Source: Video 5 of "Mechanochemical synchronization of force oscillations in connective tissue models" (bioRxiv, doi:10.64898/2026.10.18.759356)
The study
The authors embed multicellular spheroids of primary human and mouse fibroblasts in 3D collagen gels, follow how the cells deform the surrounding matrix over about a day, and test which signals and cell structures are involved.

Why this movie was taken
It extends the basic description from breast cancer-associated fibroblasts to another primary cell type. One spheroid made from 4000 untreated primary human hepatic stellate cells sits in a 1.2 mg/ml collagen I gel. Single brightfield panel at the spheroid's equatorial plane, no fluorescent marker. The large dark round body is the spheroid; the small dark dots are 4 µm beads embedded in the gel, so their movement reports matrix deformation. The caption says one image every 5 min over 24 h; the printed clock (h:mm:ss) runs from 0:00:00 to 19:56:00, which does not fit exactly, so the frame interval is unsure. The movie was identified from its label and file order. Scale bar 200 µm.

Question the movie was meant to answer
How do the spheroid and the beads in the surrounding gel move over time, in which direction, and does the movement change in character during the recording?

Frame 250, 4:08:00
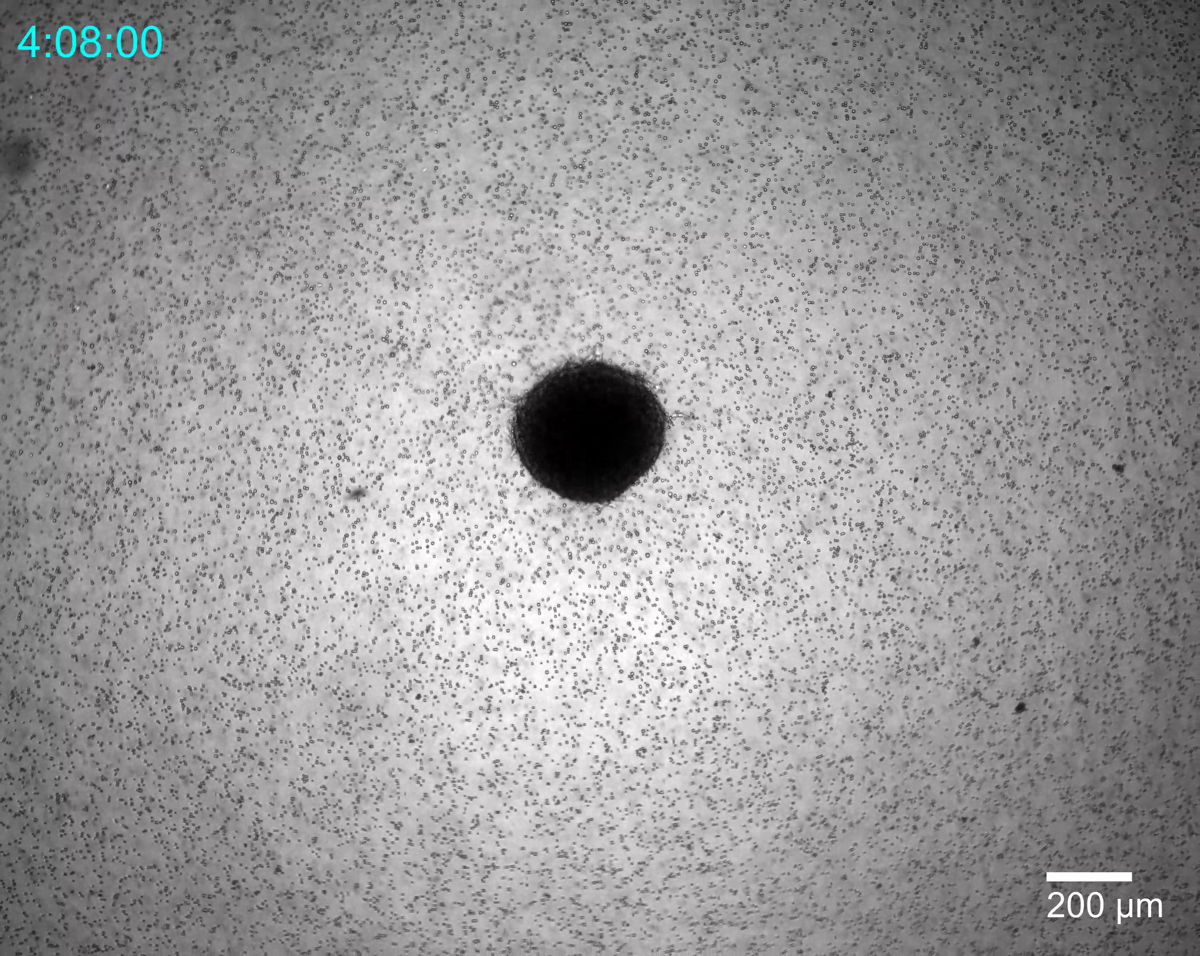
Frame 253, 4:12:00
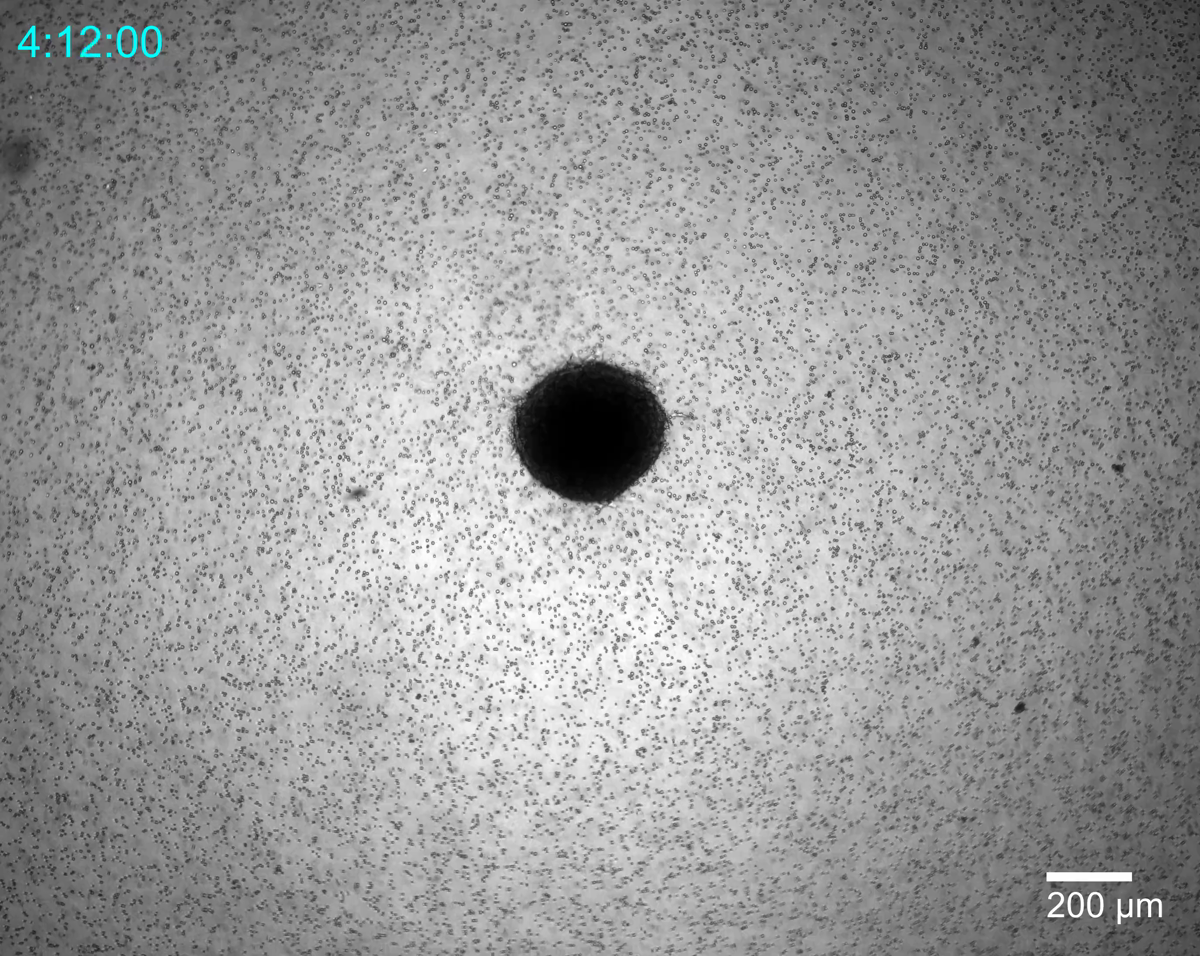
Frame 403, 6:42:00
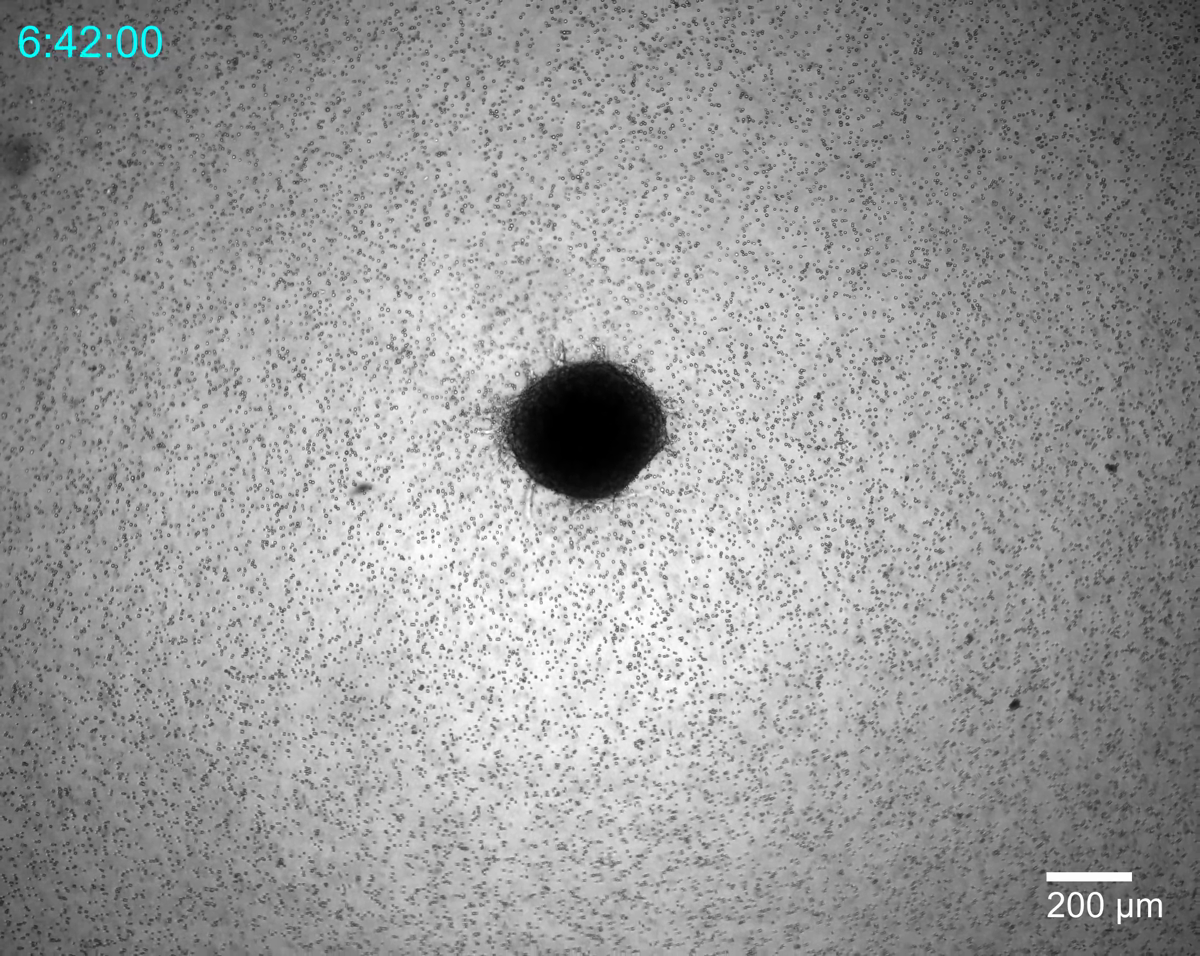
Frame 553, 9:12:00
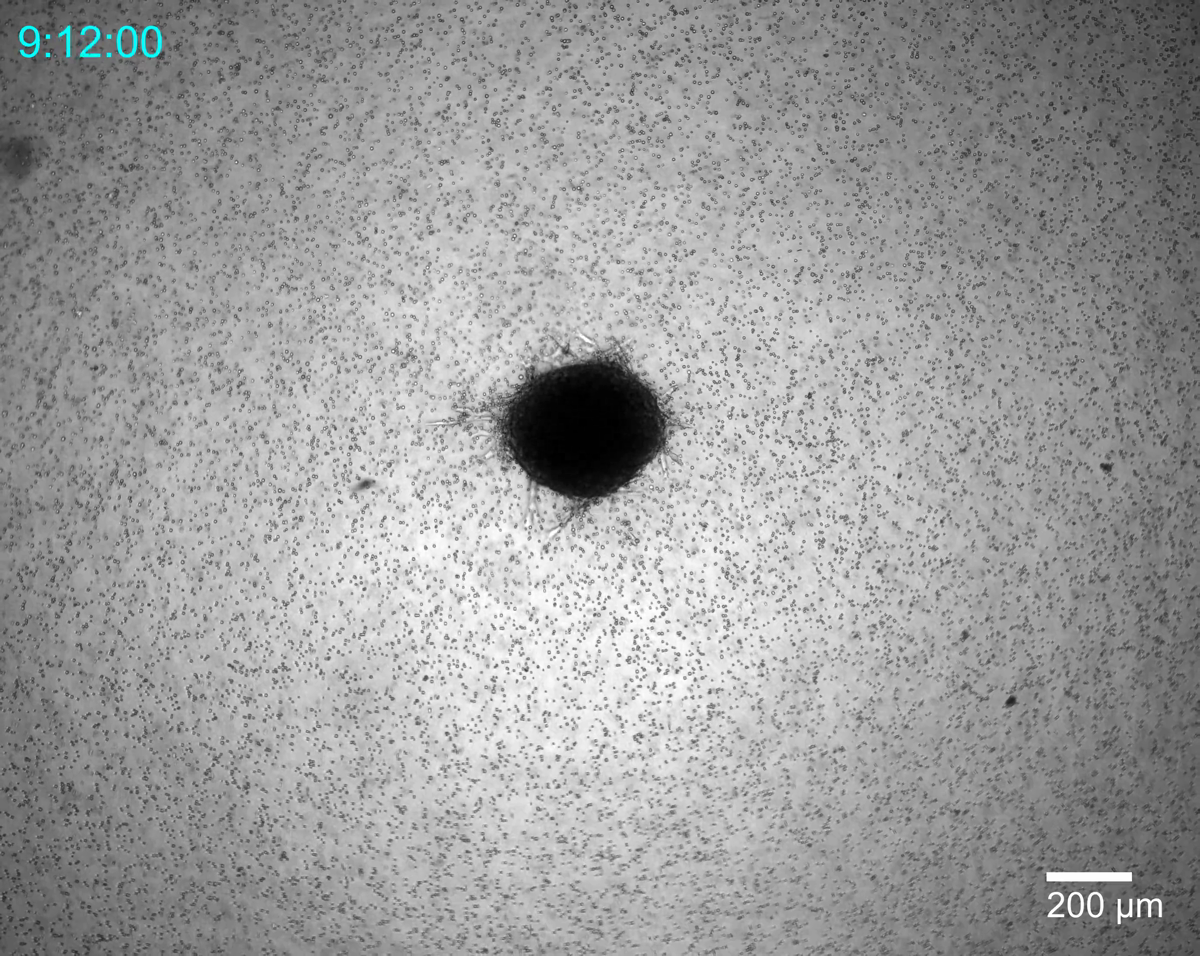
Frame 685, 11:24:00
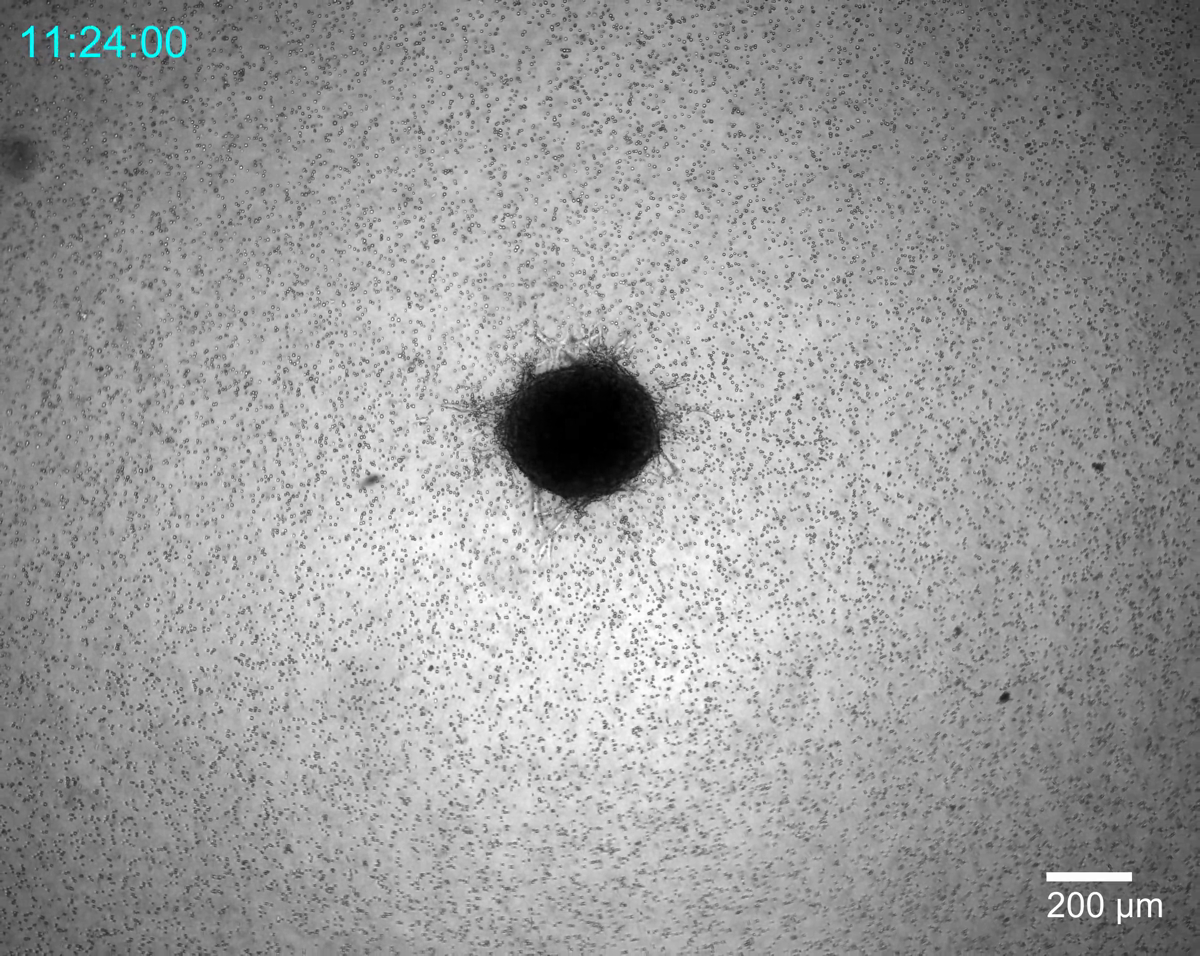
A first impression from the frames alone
In each release the nearby gel moves farther out than the spheroid edge, so the slack seems to come from the shell of cells and processes rather than from swelling of the core. Seen (earlier measurements): near beads move out about 7.5 µm per side at 11:28, 7.6 µm by 12:58 and 4 µm at 14:36. The dense body widens only about 8, 10 and at most 3 µm in total, which is roughly 4, 5 and 1.5 µm per side. Established knowledge: if a swelling or pushing core drove the gel, displacement should be largest at the core surface and fall with distance. Inference: the layer between core and near gel lengthens during a release. This favours loss of tension in rim cells and protrusions over active pushing by the core, the alternative the notes left open. The dark silhouette may hide the true edge, and the near beads span a range of distances, so this is suggestive only.

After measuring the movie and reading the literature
Gel often outruns the spheroid edge during releases
In 10 of 11 sudden force releases by one liver stellate cell spheroid, nearby collagen sprang outward farther than the spheroid's own edge, so part of the slack lies in the layer between them; what in that layer yields is untested.

A fibroblast spheroid tightens collagen for hours, then briefly lets go. Where does the slack come from? First, what went against the reading: the named release near 3:22 shows no lasting edge deficit; the deficit does not follow process cover across the 11 releases (rho 0.01); in a second cancer-associated fibroblast spheroid gel exceeded edge in only 16 of 35 later pulses. No cell is labelled, so lengthening of processes could not be tested.

What is seen is solid for this spheroid. In 10 of 11 releases, gel 70-140 µm beyond the edge moves out farther than the edge, 4.3-8.9 against 2.6-5.4 µm, mean ratio 0.63. Displacement rises outward from the edge to a peak or plateau and then falls slowly. Artificially expanded frames showed that the method returns an equal push as equal and an imposed deficit as a deficit. The edge lags the gel by about 0.55 min in 10 of 11, and moves slightly inward on the first gel step in 3 of 11; with two-minute frames this is suggestive. The deficit is lopsided, largest below.

It repeats clearly in one of four other movies: 41 of 41 pulses after 5.6 h in SI Video 1, against 6 of 10 before 5.2 h. It is partial in the SI Video 12 control and absent in an early confocal recording (0 of 5), the single healthy-fibroblast pulse, and the ERK-inhibited panel (0 of 5). These differ in age, drug and pulse strength as well as in processes.

A lone core expanding in a passive elastic gel should give displacement falling with distance. So the layer between body and gel must yield, by loss of tension in cells and processes there, or by slip, rearrangement or fluid delay in compacted collagen. Late sectors with more dark material show larger deficits (rho 0.74, 12 neighbouring sectors), but that material includes crowded beads and could also bias the edge. The edge still supplies about three fifths of the gel movement, so 'shell rather than core' is only partly supported.

The preprint plots gel displacement from about two radii outward and models force at a spherical surface; I found no edge-to-gel comparison in its text, captions or Figures 1, 2, 7, ED 1, 4 and 8. The nearest opened paper, the same group's method, excludes this near zone. A glioblastoma study reports a slow, drug-driven edge-gel mismatch. New is the release profile itself, counted in one stellate-cell and one CAF spheroid.

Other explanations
(1) Compacted, slipping, rearranging or fluid-delayed collagen near the body, without process lengthening (0.3): now a strong rival, because deficit tracks dark crowded material by sector but not cover over time, and gel ratchets in past an almost fixed edge (recovery in Video 1: edge -0.65, gel -2.96 px). 
(2) Optical: silhouette or overlying cells pin the apparent edge (0.12). For: deficit is larger where dark material is denser. Against: synthetic controls, agreement at grey 45-80, and edge=gel cases by the same method; out-of-plane beads should reduce, not raise, gel motion. 
(3) Core or rim loosening alone (0.08): fits release 201, Video 7, the ERK panel and many Video 12 pulses; against, the rising profile in 10 of 11. 
(4) A wave, or sideways motion of the body, peaking in sectors at different times (0.05 as sole cause): explains the sector pattern and perhaps the lag, but the edge does not catch up later in 10 of 11. 
Active pushing by the core as sole driver is disfavoured in the ten; profile alone cannot separate pushing from lost tension where edge >= gel.

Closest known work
Nearest opened: PMC7192581 (passages), same group's spheroid force method: collective twitching of Luminal B spheroids and slow displacement decay near the surface, but it uses only displacements beyond two radii to avoid invading cells. Left as new: the near-edge profile of a release and the edge-gel deficit. 
PMC11069407 (passages opened): glioblastoma edge expands while gel moves in, with matrix building up at the rim; same kind of edge-gel mismatch, but slow, pre-invasive and drug-driven, not pulses. 
Not opened beyond title and opening: PMC6946139 (endothelial protrusions and matrix displacement), PMC2764386 (protrusive fibroblasts contract matrix). PMC13738475 is the source preprint.

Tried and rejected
Process cover explains deficit over time: no, rho 0.01 over 11 releases. Steady growth of the deficit with age in the HSC movie: no, ratios scatter 0.45-0.78 after the first. Universal late pattern: no, 16 of 35 in Video 12 control. Magnification or focus change: far gel moves slightly less than near gel, not more. Rigid drift: translation fitted out in each shell. Later catch-up of the edge: only in release 201. Video 7 circle fit is rough, one sector without translation fit, so only edge-minus-gel is used. Video 2 gave only one pulse, so it is weak as a control.

